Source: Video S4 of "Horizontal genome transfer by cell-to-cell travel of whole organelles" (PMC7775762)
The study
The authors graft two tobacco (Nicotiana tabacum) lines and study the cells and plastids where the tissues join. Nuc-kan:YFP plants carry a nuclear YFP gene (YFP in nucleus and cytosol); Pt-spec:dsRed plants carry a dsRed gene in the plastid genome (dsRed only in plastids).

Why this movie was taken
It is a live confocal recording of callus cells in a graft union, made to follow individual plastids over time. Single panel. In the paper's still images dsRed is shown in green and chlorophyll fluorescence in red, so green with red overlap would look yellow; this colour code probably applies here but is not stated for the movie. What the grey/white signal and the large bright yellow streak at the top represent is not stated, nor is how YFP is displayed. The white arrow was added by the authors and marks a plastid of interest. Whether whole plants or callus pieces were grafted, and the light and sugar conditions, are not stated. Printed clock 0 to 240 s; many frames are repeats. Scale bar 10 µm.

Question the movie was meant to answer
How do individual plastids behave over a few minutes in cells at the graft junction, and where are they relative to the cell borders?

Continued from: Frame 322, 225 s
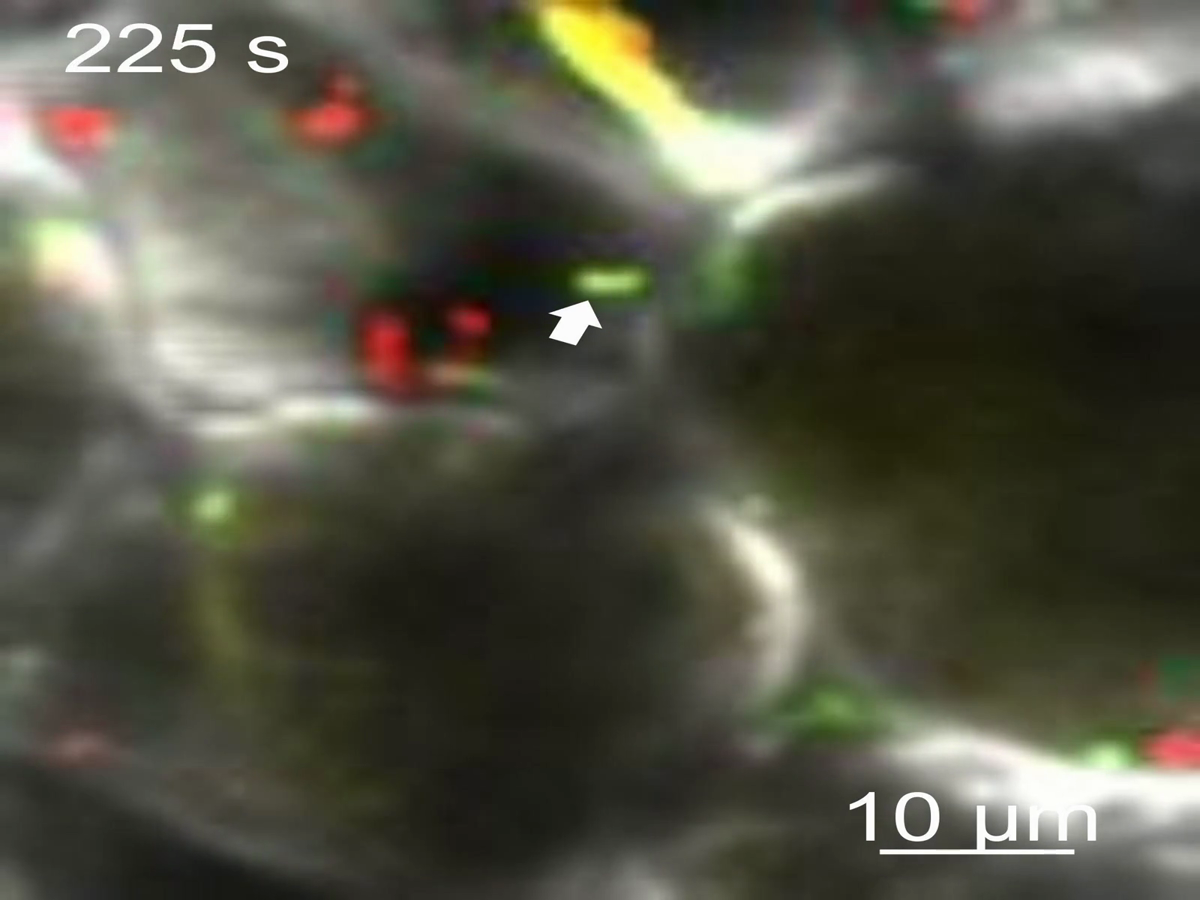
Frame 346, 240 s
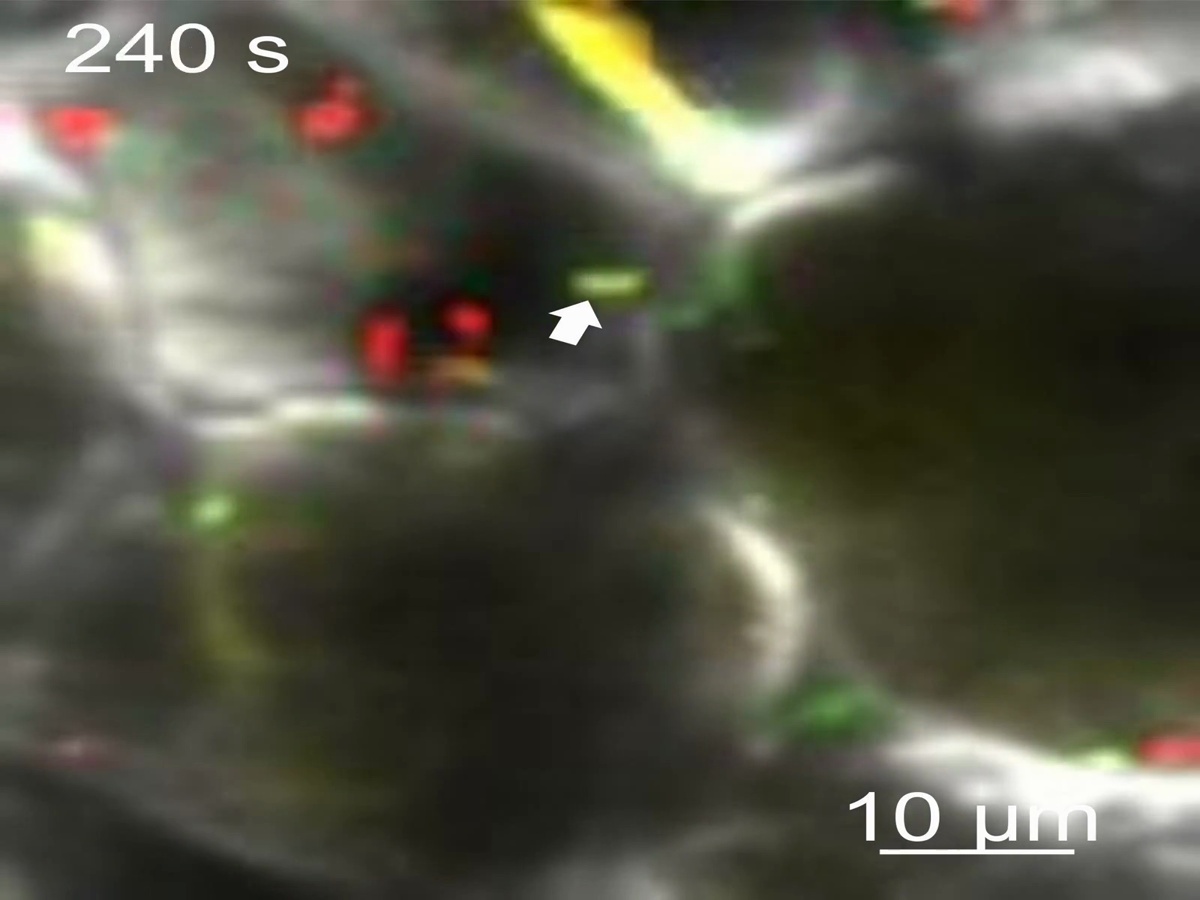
The small plastid on the upper cell's side of the border stays put to the end of the recording, so it has now persisted there for about 50 s since it became clear at 189 s. It keeps its rod form, about 3 µm long, with a mixed signal consistent with dsRed plus chlorophyll, and dims slightly at the last time point without moving inward. It is probably held in a thin layer of cytoplasm near the wall.

The original dsRed plastid remains active across the border. It keeps a steady dsRed signal to 234 s, dims and thins briefly at 237 s, and by 240 s has a dim, hooked lower extension reaching the border zone, 1 to 2 µm short of the rod. This repeats the projection at 183 s and fits pulling by the cytoskeleton, but no strand joins the two. Repeated probing opposite a lasting tagged plastid is compatible with transfer through a local wall opening. Neither the opening nor the passage is seen, so the movie supports that idea without proving it.

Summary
At a graft union, callus cells of two tobacco partners meet at shared walls, and each cell's plastids lie in thin cytoplasm around what is probably a large vacuole. Plastid-encoded dsRed should mark one partner's organelles. The arrowed dsRed plastid began near a corner of the large cell and, while lengthening, tilting and rounding up, crept about 3 µm along and toward the border by 108 to 120 s (under 0.03 µm per second). It touched the border at 120 and 129 s, then returned about 2 µm toward the corner by 144 s and stayed there, sending dim extensions back to the border (159 to 174, 183 and 240 s). Cytoskeletal pulling on a tethered organelle probably drives this, though turning through the focal plane contributes. At 153 s a small tagged body appeared on the upper cell's side. It faded by 174 s, returned at 183 s, became clear at 189 s about 2 µm long, extended its inner end by 210 s and remained until 240 s as a rod about 3 µm long. The original plastid's dsRed fell to roughly half by about 100 to 120 s, more than in other tagged bodies, and then held steady while the rod appeared. Walls and most chlorophyll-bearing plastids kept their places, so this was not sample drift. The picture appears stretched sideways, so lengths along the corner-to-border direction may be somewhat underestimated.

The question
Partly answered. Plastids at this junction reshape within seconds but travel only micrometres in minutes. The original dsRed plastid stays on the large cell's side throughout, whereas a second tagged body lies apparently inside the upper cell by the end (compare 0, 63 and 144 s with 189 and 240 s). The authors' arrow steps from the plastid's tip across the border to that body, and their legend calls the recording cell-to-cell transfer. Its sudden appearance, its persistence and its place opposite the spot that the plastid touches fit this. A small tagged body in a recipient cell also fits the authors' measurements, which give transferred plastids of 2 to 5 µm. But no frame shows a wall opening, a connecting strand or the passage itself, a gap of about 1 to 3 µm remains, and the original loses no dsRed as the rod brightens. Movement into focus or overlap in depth is not excluded. The companion recording of this same junction makes entry into the upper cell more plausible: another dsRed plastid moves from the adjoining narrow cell across a faint wall line into the upper cell, over 10 µm in about 40 s, and meets a chlorophyll-bearing plastid.

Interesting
First, the original plastid combines dsRed with a chlorophyll-like signal at 0 s, shows much less of it by about 100 s, and the rod has a clearly mixed signal from 189 s. Thylakoids might have segregated into a departing part, but I have low confidence: the lower-junction plastid also halves and regains its chlorophyll signal within seconds, probably by rolling. Separate-channel z-stacks with quantified chlorophyll would tell.

Second, the plastid repeatedly touches one patch of border, near where the resolved strip of wall ends. Local tethering is moderately likely; targeting of a wall opening is a guess. In leaf cells of a related tobacco, plastid extensions grow along microtubules and anchor on actin (PMC5815851), so labelling both, with drugs against each, and correlative electron microscopy of that patch could test both ideas.

Third, other dsRed-like bodies appear within the upper cell's outline: a mixed-signal body beside the paired chlorophyll-bearing lobes (63 and 240 s, and also visible in the companion recording) and one far from the border, seen only from about 138 to 156 s. The cell might already hold foreign plastids, as that recording suggests it can, or my partner assignment may be wrong; confidence is low to moderate. If so, the rod too could have entered earlier or by another border. Nuclear YFP imaging and three-dimensional wall staining, followed by single-cell plastid genotyping, would test this.

